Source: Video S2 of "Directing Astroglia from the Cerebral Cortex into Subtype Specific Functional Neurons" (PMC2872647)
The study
The authors culture astroglia from the cerebral cortex of postnatal day 5-7 mice, use retroviruses to force expression of single transcription factors that act in embryonic forebrain development, and test what this does to the cells' identity.

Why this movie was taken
It follows one cell of proven astroglial origin at high magnification, from a larger field shown in Video S1. The culture is from GLAST::CreERT2/Z/EG mice given tamoxifen between P2 and P7, so GFP permanently labels astroglia that underwent recombination. It was transduced with a retrovirus encoding Neurog2 and, via an IRES, DsRed. Single view that switches between imaging modes: green images show GFP (fate-mapped cells) together with bright field; bright-field images show cell shape; grey-scale fluorescence images show DsRed (transduced cells). Red arrows mark the tracked cell. Bright field was taken every 4 min, DsRed every 6 h and GFP every 12 h, with a 20x objective at 37°C; the movie shows only selected images. The printed clock runs from 0 days 17 h to 4 days 18 h; its zero point is not stated for this movie. No scale bar.

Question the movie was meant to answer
What happens to the shape and behaviour of an individual fate-mapped astroglial cell over several days after transduction with Neurog2?

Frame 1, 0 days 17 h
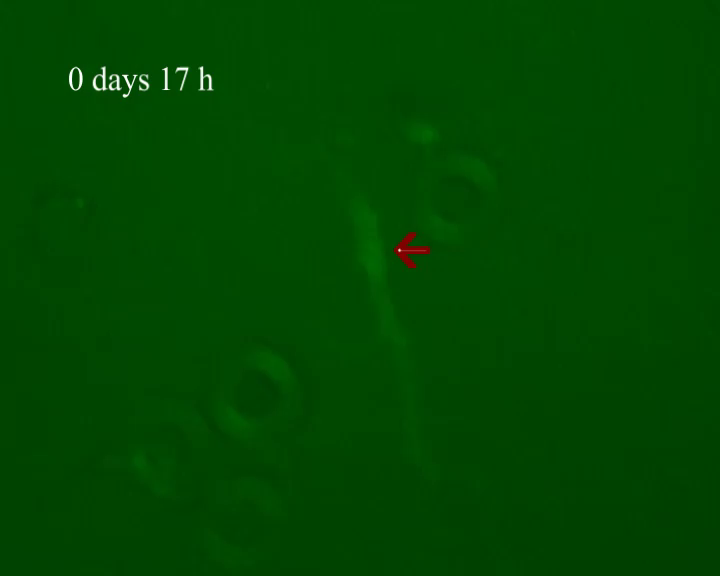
The cell under the arrow is an astroglial cell from the postnatal mouse cortex, and it carries a permanent record of that origin. GLAST drives CreERT2 in astroglia, and tamoxifen allows Cre to recombine the reporter, so GFP stays on in the cell and its progeny even if their identity later changes. Astroglia normally support neurons by clearing glutamate and buffering ions, and in early postnatal culture many still divide. The retrovirus exploits this, since it integrates only in dividing cells, and delivers Neurog2, a proneural bHLH factor that drives glutamatergic neurogenesis in the embryonic cortex. DsRed, made from the same transcript, reports transduction. The experiment asks whether this one factor can override an established glial programme.

At 17 h the tracked cell is GFP-positive, though faintly, which places it in the astroglial lineage. The wider-field companion movie began 18 h after infection, so the clock probably counts from infection. The cell is flat and elongated, with a broad body that tapers into one long, smooth process, a shape compatible with an immature or cultured astroglial cell. An elongated outline alone is not evidence of neuronal conversion. The rings nearby are shadows in the optics, so they say nothing about cells dividing or dying. DsRed is not shown here, so whether Neurog2 is already being expressed remains open.

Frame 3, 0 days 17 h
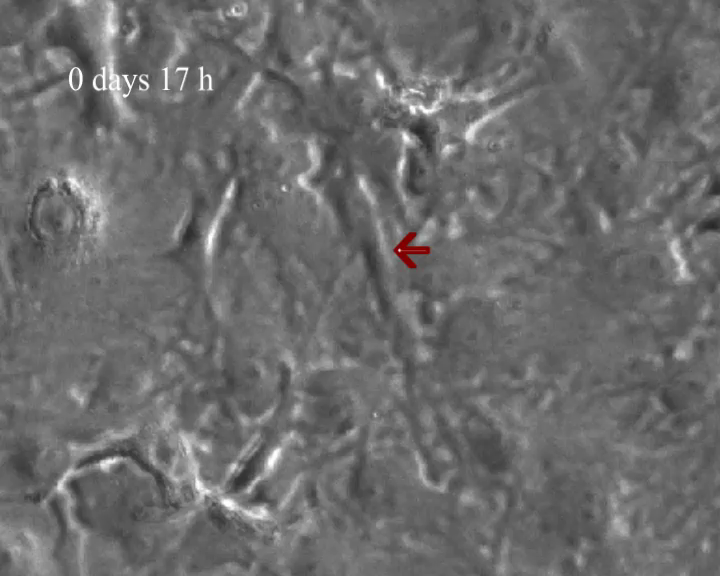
No time has passed, so this view shows the setting of the tracked astroglial cell rather than a change in it. The cell lies spread and well attached within a crowded layer of flat cells and overlapping processes. Its edges are low in contrast and follow the GFP outline, from the tapered body along the long process to a small, blunt end. Such weak relief suggests a thin, adherent cell. Young neurons in culture usually have a compact, rounded, refractile soma with fine neurites, and this cell has none of these, so its shape gives no sign of conversion yet.

The close neighbours matter because their contacts and secreted factors probably help keep the cell glial, while also giving it a surface to grow on.

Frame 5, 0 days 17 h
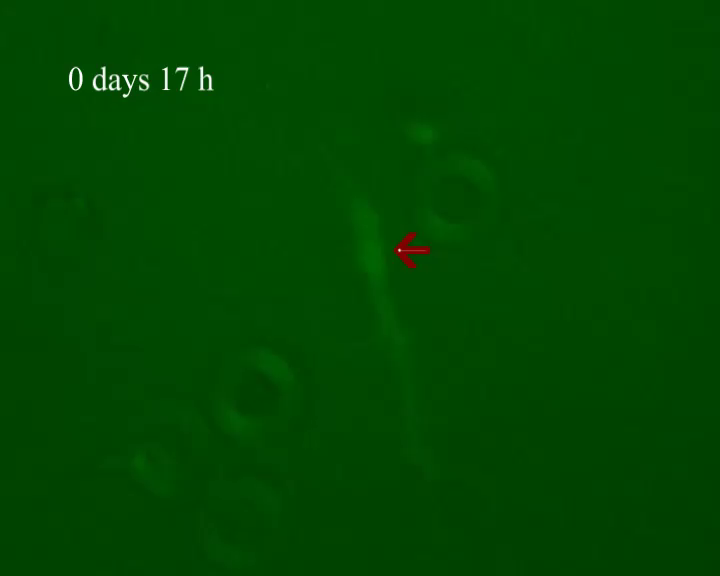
The astroglial cell has not changed, because this view returns to the GFP signal at the same 17 h time point. GFP is spread through the cytoplasm, strongest in the thick cell body and weaker along the thinning process, so it marks one continuous cell among its unlabelled neighbours. No other cell in the field has a clear GFP-filled outline. Tamoxifen-induced recombination is typically mosaic, so this sparse labelling probably reflects Cre acting in only some of the astroglia; the unlabelled cells could still be astroglia. The isolation helps, since later shape changes can be assigned to this cell with less risk of confusing it with a neighbour.

One refinement: a very faint extension also seems to leave the opposite end of the body, so the cell may be bipolar and not drawn out on one side only. GFP reports origin, not current identity, and Neurog2 expression remains untested here.

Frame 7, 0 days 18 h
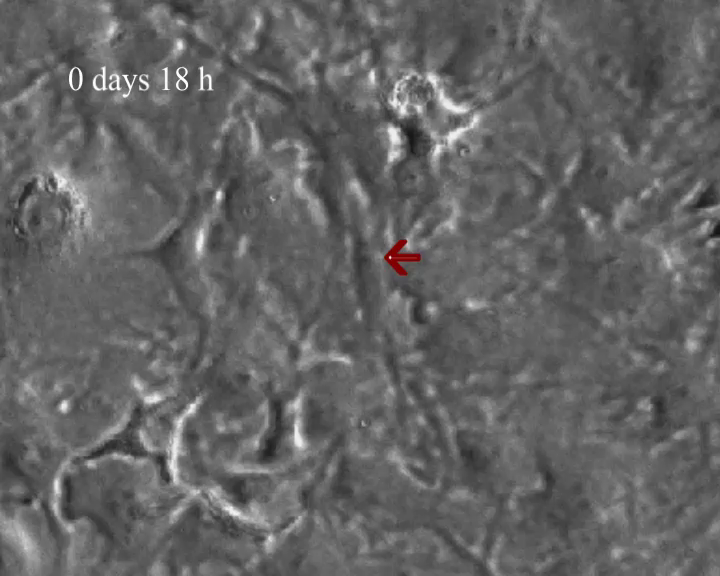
The astroglial cell keeps its flat, drawn-out form over this first hour, with no visible sign of conversion. Its body still lies thin and low in contrast among its neighbours, and the long process still runs to a blunt end. It has not rounded up or divided, and its soma has not become compact and refractile. That stability is expected even if Neurog2 is already present: as a transcription factor it must first switch on target genes, whose products then remodel the cytoskeleton and adhesion, and in other reprogramming work such shape changes take a day or more. The frame cannot tell this delay from a cell that is not yet expressing the factor.

A low-relief band continues from the opposite end of the body, which fits the bipolar shape suggested by GFP, although it could be a neighbour's process crossing there. The granular, refractile cell nearby is a separate cell, and its brightness says nothing about the tracked one.

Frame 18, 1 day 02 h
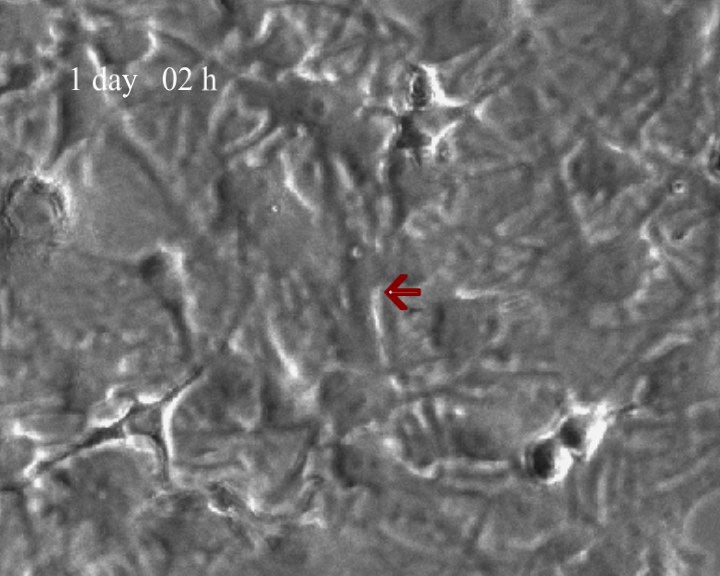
The tracked astroglial cell stays thin, adherent and drawn out over these eight hours, so its shape still shows no clear neuronal conversion. A brighter edge now runs along it beside the arrow, which could mean slight narrowing or thickening, or a neighbour's edge pressed against it. The tracking mark has shifted a little along the cell's long axis while the landmark cells hardly moved, so the body may be creeping along its own process, though this is tentative. The blunt end can no longer be followed with confidence, because ridged, sheet-like extensions of overlapping cells now fill that area.

The neighbours remodel more. One flat cell draws into a compact, darker body with a trailing process after about 22 h. Another thick, refractile cell appears by 1 day 00 h and shows two rounded lobes two hours later, perhaps after dividing. Without GFP or DsRed here, neither change can be credited to Neurog2. The layer is alive and motile, so the tracked cell's stability is not general inactivity.

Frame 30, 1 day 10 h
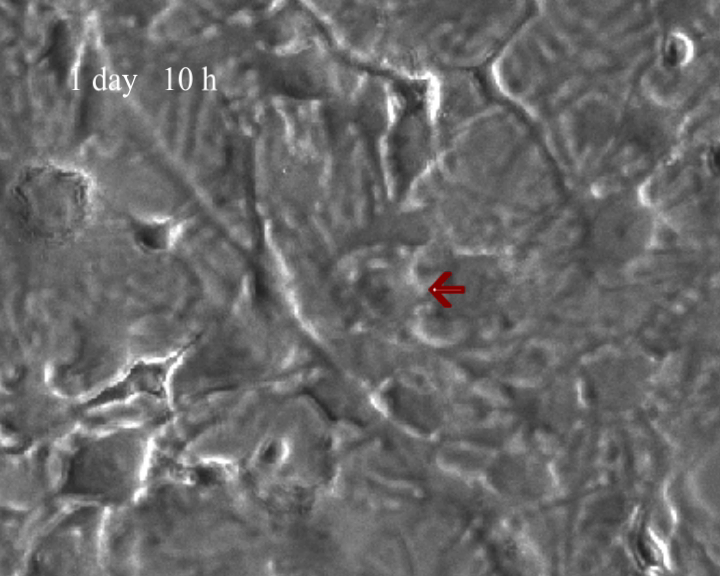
The tracked astroglial cell appears to be losing its narrow, drawn-out outline, although it has not become neuron-like. The bright edge beside it shortens, fades after about 1 day 06 h and is gone by 09 h. At 10 h a broader, granular area with lobed borders lies at the arrow, probably the cell body. This would fit a cell withdrawing its process and redistributing its adhesions, but a neighbour sliding across, or a focus change, could look the same. No compact, refractile soma or fine neurites are visible, so Neurog2-driven conversion is still not evident.

Relative to its neighbours, the marked position keeps advancing in the direction of the old process and from about 08 h also shifts sideways. Creeping along that process therefore remains likely, with a change of heading at the end, as far as the mark follows the cell.

Neighbouring cells are faster. The two-lobed cell loses its rounded form by 03 h, perhaps as daughters re-spread. A spindle-shaped profile appears there by 05 h, shows two swellings by 07 h and is indistinct by 09 h. Nearby, a long process becomes more prominent. These changes probably reflect ordinary motility, since reporter status is not shown here.

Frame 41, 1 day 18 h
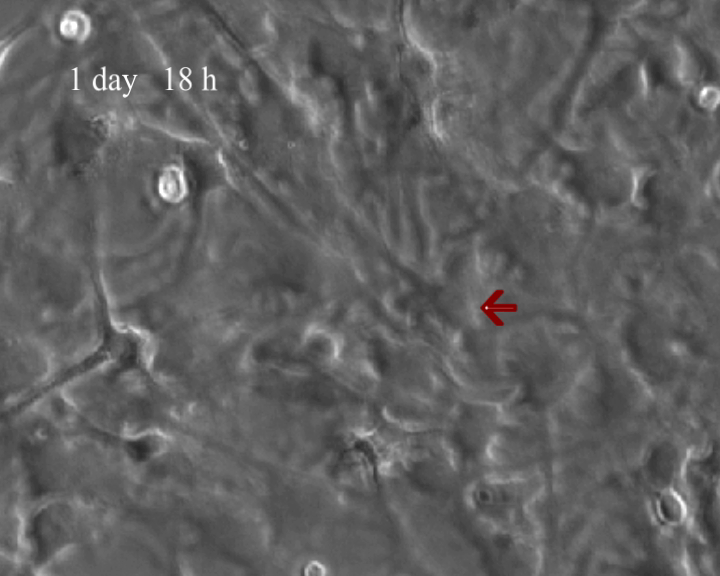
The tracked astroglial cell continues to shift through the layer, and its shape is now hard to read, with no convincing neuronal form. Its marker moves away from the long neighbouring bundle until about 16 h, then partly back across, while also advancing in the direction taken over the previous hours. Since 17 h the mark has travelled roughly half the cell's original visible length relative to its neighbours, so this is slow but mostly one-way migration. A bright-edged, angular profile lies at the arrow at 11 h and is gone by 12 h, and a small darker patch with a bright edge at 14 h does not persist as a compact soma. By 18 h the cell merges with converging, low-contrast processes. The lobed area I read at 10 h as a cell body is also gone by 12 h, when contrast softened, so bright field alone cannot say whether the process has been withdrawn.

A neighbour remodels faster. It draws its broad, angular body together and shows a thin process by 13 h that is long by 14 h and persists, probably through cytoskeletal reorganisation. Another small cell seems to round up by 16 h, perhaps for division or detachment. Without reporters here, neither can be tied to Neurog2.

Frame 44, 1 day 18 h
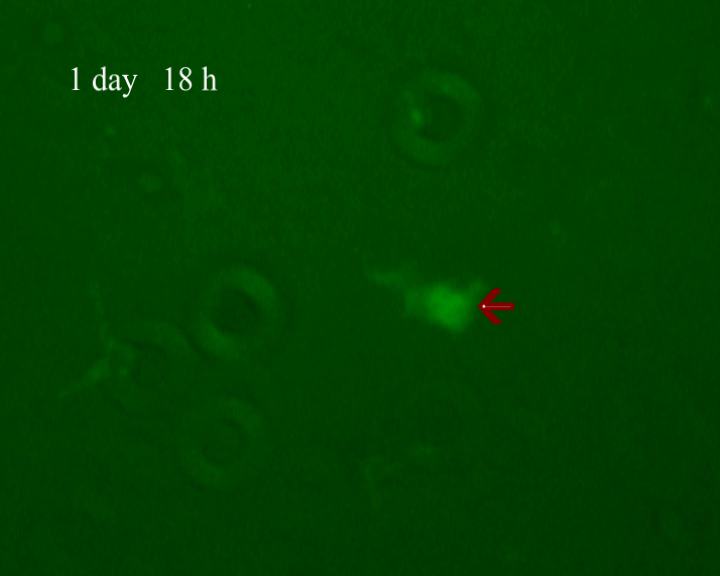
No time has passed since the last view, but GFP shows that the astroglial cell has reorganised since 17 h. The long, tapering process is no longer visible; the lineage label now fills a body that is clearly shorter and about twice as broad, with a short, blunt extension on one side and small projections at the margin. The cell's long axis has also turned by more than 50°, so it has changed polarity as well as shape while moving. Withdrawing a process and gathering cytoplasm this way probably needs weaker adhesion and actomyosin contraction. Its visible area has not shrunk, so this is not yet the small, rounded soma of a young neuron. The change could be an early effect of Neurog2, but migration or preparation for division could look the same, and very thin neurites might be too faint to see. The stronger body signal may only mean thicker cytoplasm, not more GFP.

This supports withdrawal of the process, although bright field could not time it because overlapping neighbours hid the outline.

Two neighbours, including the one with the long process, glow faintly, which could be weak GFP or autofluorescence. Transduction is still not shown.

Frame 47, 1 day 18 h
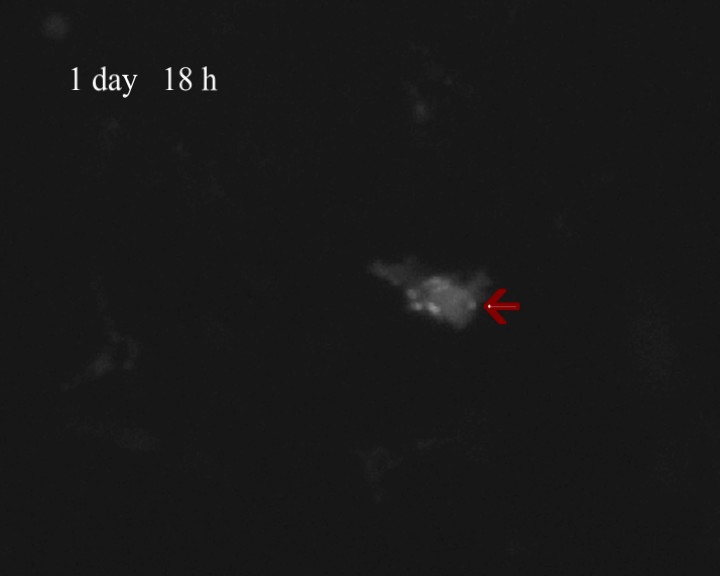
The astroglial cell is now shown to be transduced: the cell that carries the GFP lineage label also contains DsRed, so it is very probably making Neurog2 from the same transcript. No time has passed since the GFP view, and DsRed was not shown earlier, so when expression began is unknown. Because this retrovirus integrates in dividing cells, the cell or its parent was probably cycling around infection. The shortening and broadening seen at 18 h could therefore be an early Neurog2 response, though timing alone does not prove cause.

DsRed fills the same short body, blunt extension and small projections, with no neurite revealed. Unlike GFP, it also forms bright granules, mostly clustered on the side of the body facing the extension. These are probably DsRed aggregates or protein held in lysosomes, and their distinct pattern argues against simple GFP bleed-through. In mouse tissues DsRed is known to aggregate (PMC5342341).

The faint neighbours reappear here with similar outlines, which favours autofluorescence, although weak expression of both reporters remains possible.

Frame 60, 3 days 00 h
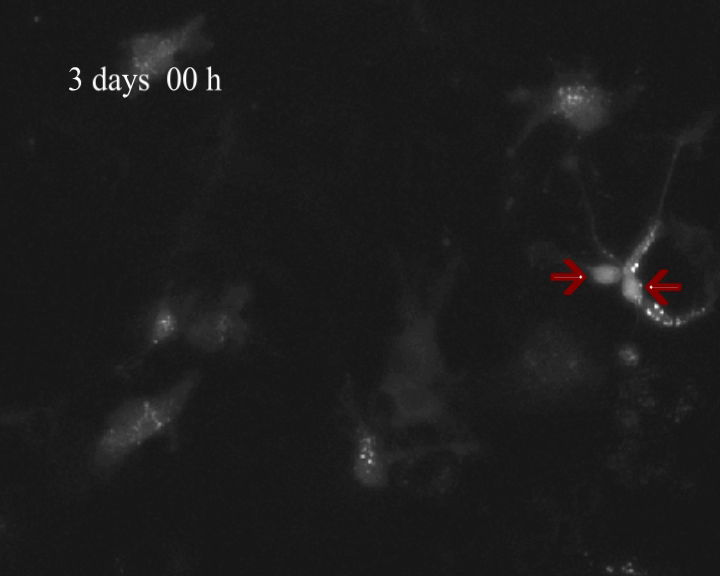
The astroglial cell divides, and both daughters then take on a neuron-like form. It is still a single angular cell at 2 days 00 h, but two adjoining daughters are marked in a broad, flat patch by 06 h; mitosis itself is not seen. Both keep DsRed, as expected if each inherits the integrated provirus, and GFP in the wider-field companion movie marks both at 06 and 18 h. They separate by 12 h. At 18 h they are still irregular, but slender, partly branched processes already leave both cells and the lower one has begun to round. The sharpest change comes in the last six hours: both somata become small and compact, together covering about two thirds of their 18 h area, and long, thin processes extend from the touching pair, one with a broader tip that may be a growth cone. Neurog2 targets are probably driving this cytoskeletal remodelling, although shape alone does not prove neuronal identity. DsRed granules now line the thicker processes, suggesting they moved out with the cytoplasm.

The flat patch at 06 h makes the shortening at 1 day 18 h more likely motility or preparation for division than lasting conversion.

Other DsRed-positive cells stay broad, so responses vary. One neighbour rounds up brightly by 2 days 06 h, and granular remnants nearby later suggest it died.

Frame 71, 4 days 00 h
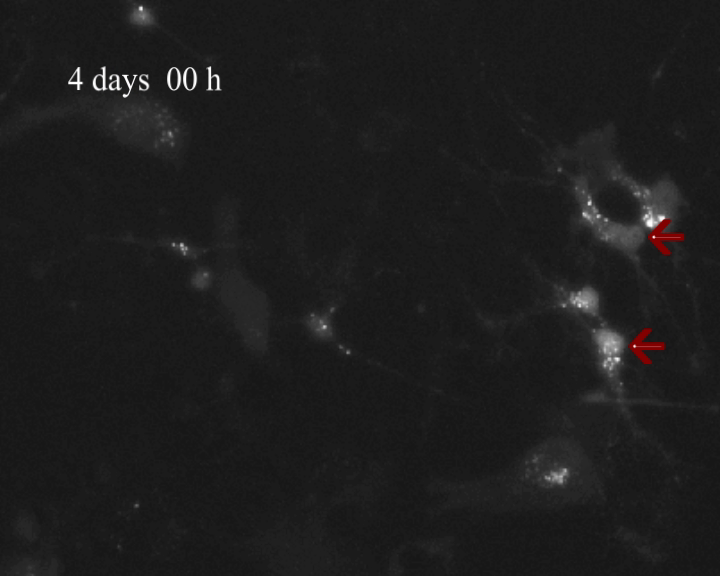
The two daughters keep their neuron-like form and become motile, polarised cells, so the change at 3 days 00 h was not just a passing rounding. They part by 06 h, one stretching into a slender spindle with a long, thin process at each end. They come closer again at 12 and 18 h without their somata touching, then drift apart by 4 days. Each later shows a compact soma with a granule-rich process and finer neurites; the lower daughter is smaller and brighter, probably because it is rounder and thicker.

DsRed granules gather on one side of the soma, at the base of a thick process. If they are lysosomal, this probably reflects microtubule-based polarity, as in migrating neurons whose organelles sit ahead of the nucleus. The lower daughter's nearest granules lie to one side at 12 and 18 h and on the side away from its sister at 4 days, suggesting repolarisation. GFP in the wider-field companion movie identifies both daughters at 06 and 18 h, but a similar cell lies beside the lower one, so the assignment at 4 days rests on the tracking mark.

Several other DsRed-positive cells are now compact with thin processes while some stay broad, so conversion is neither unique to this pair nor uniform. Excitability and synapses remain untested.

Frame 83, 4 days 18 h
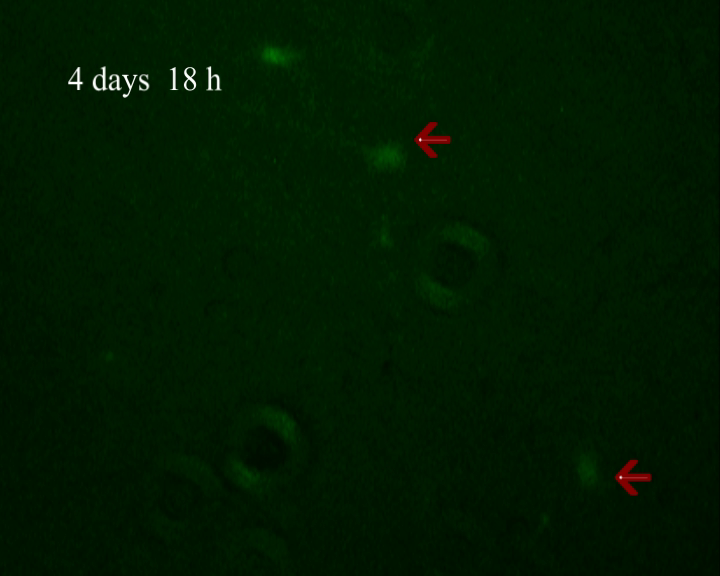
The two daughters move apart, to roughly three times their spacing at 4 days 00 h, and keep their neuron-like form, and GFP now reconnects both to the astroglial lineage. By 06 h they are bright, elongated cells with long processes; by 12 h their somata are rounder with several finer neurites, and these forms persist. Remodelling of microtubules and actin probably drives both neurite growth and soma movement.

GFP marks both somata dimly and can just be followed along the upper daughter's thickest process; the finer neurites seen with DsRed are probably too thin to detect. Bright DsRed neighbours, one at least as bright as the daughters, lack clear GFP, so bleed-through is unlikely. In the wider-field companion movie GFP marks both daughters at 06 h, and not the compact cell lying between them, so a mix-up of the lower daughter is unlikely. Another cell carries both reporters, but its history is unclear.

The upper daughter travels toward its granule-rich process, but the lower moves away from its own between 06 and 12 h, so granule position does not reliably show migration direction.

Two other DsRed-positive cells end rounded and without processes, perhaps dying. The tracked pair shows neuron-like change in fate-mapped astroglial progeny, consistent with Neurog2 action, but not neuronal function.

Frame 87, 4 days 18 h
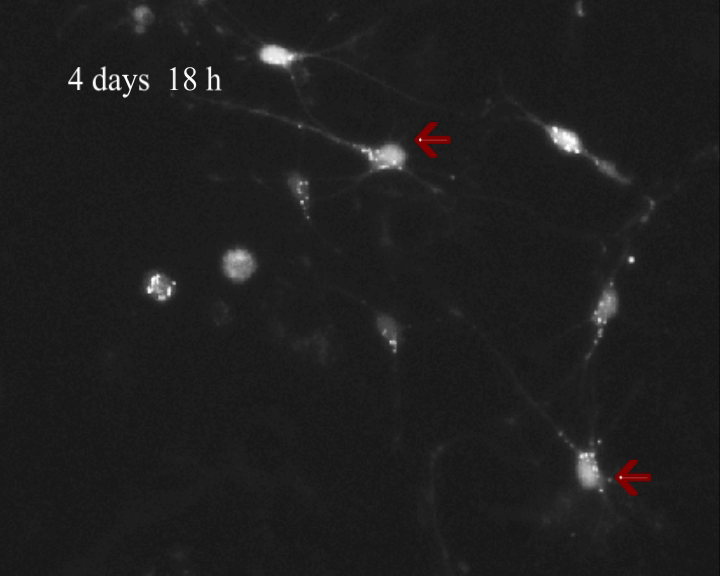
The daughters have not changed, since no time passes here and the two reporters are only shown in turn. Both somata carry the GFP lineage label and DsRed, so these neuron-like cells are very probably transduced progeny of the fate-mapped astroglial cell.

DsRed fills the finer branches that GFP does not reveal, while the upper daughter's main process carries a trace of GFP as well, tying that neurite to the lineage too. The upper daughter has one long, thicker process and several thinner ones; the lower sends out multiple fine neurites, mainly from the pole facing the upper cell. Such unequal processes suggest early polarity, but cannot tell axon from dendrite. The granules sit where these processes leave the soma, so they may mark where organelles enter growing neurites, more than the direction of travel.

Other DsRed-positive cells without clear GFP look similar, but their origin is unproven, because recombination is mosaic. The movie therefore supports division followed by neuron-like remodelling after Neurog2 transduction, with no control here for Neurog2's role. In similar postnatal cultures, cells given control retrovirus made no βIII-tubulin-positive neurons (PMC4509553). Neuronal markers, firing and synapses need separate tests.

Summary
Cre recombination permanently labels astroglia and their progeny with GFP, and a retrovirus adds Neurog2 together with DsRed. Neurog2 is a transcription factor, so it probably reshapes cells slowly, through its target genes. At 0 days 17 h, probably counted from infection, the tracked GFP-positive astroglial cell is flat, with a long tapering process. Over the next day it creeps through the layer, mostly one way, and bright field shows no clear neuronal change. By 1 day 18 h its long process is no longer visible, and its body is shorter, about twice as broad and turned by more than 50°. It now shows DsRed, so it is very probably making Neurog2. At 2 days 00 h it is a single angular cell, and by 06 h there are two daughters; mitosis itself is not shown. At 2 days 18 h both are still irregular but already have slender processes. By 3 days 00 h they have small somata, and long, thin processes extend from the touching pair. They move, part, come closer again, then separate. By 4 days 18 h each has a rounded soma with several neurites and dim GFP in the soma.

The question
After Neurog2 transduction, this fate-mapped astroglial cell loses its elongated glial shape, divides once, and yields two motile daughters that become compact and grow neurites. The movie answers the question clearly for shape and behaviour in this one lineage. GFP at 0 days 17 h and 1 day 18 h, DsRed at 1 day 18 h, 2 days 06 h and 3 days 00 h, and both reporters at 4 days 18 h show it. The wider-field companion movie strengthens the tracking, since GFP marks the same two daughters every 12 h from 2 days 06 h to 4 days 06 h. It answers only partly whether Neurog2 makes neurons. There is no control-vector cell, marker, recording or synapse here, although in similar cultures control retrovirus gave no βIII-tubulin-positive neurons (PMC4509553).

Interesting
1. Both daughters complete their sharpest change within the same six hours, soon after division. Division itself is not required, because a transfected astroglial cell in a companion movie becomes compact and grows neurites without dividing, by 2 to 3 days on its own clock. Neurog2 targets may simply need that long to accumulate, and sisters may share the timing because they inherit the same dose. The shared timing is clear in one pair only; the cause is a guess. Tracking many sister pairs and undivided cells, with a Neurog2 level reporter and control vector, would test it.

2. DsRed granules gather where processes leave the soma, and the lower daughter's cluster seems to change sides. They may be lysosomes marking microtubule polarity. The position is clear; their identity and the switch are uncertain. Live lysosome and centrosome labels, imaged every few minutes, would test this.

3. DsRed-positive cells differ: at 3 days several are still broad, and by 4 days 18 h many are compact with processes while two are round and process-free. In related cultures with inducible Neurog2 about 40% of DsRed-positive cells converted (PMC4509553). Neurog2 dose or starting state may decide between conversion and death. The variation is clear, but death is only probable. A caspase reporter, Neurog2 measurement and control vector would test it.

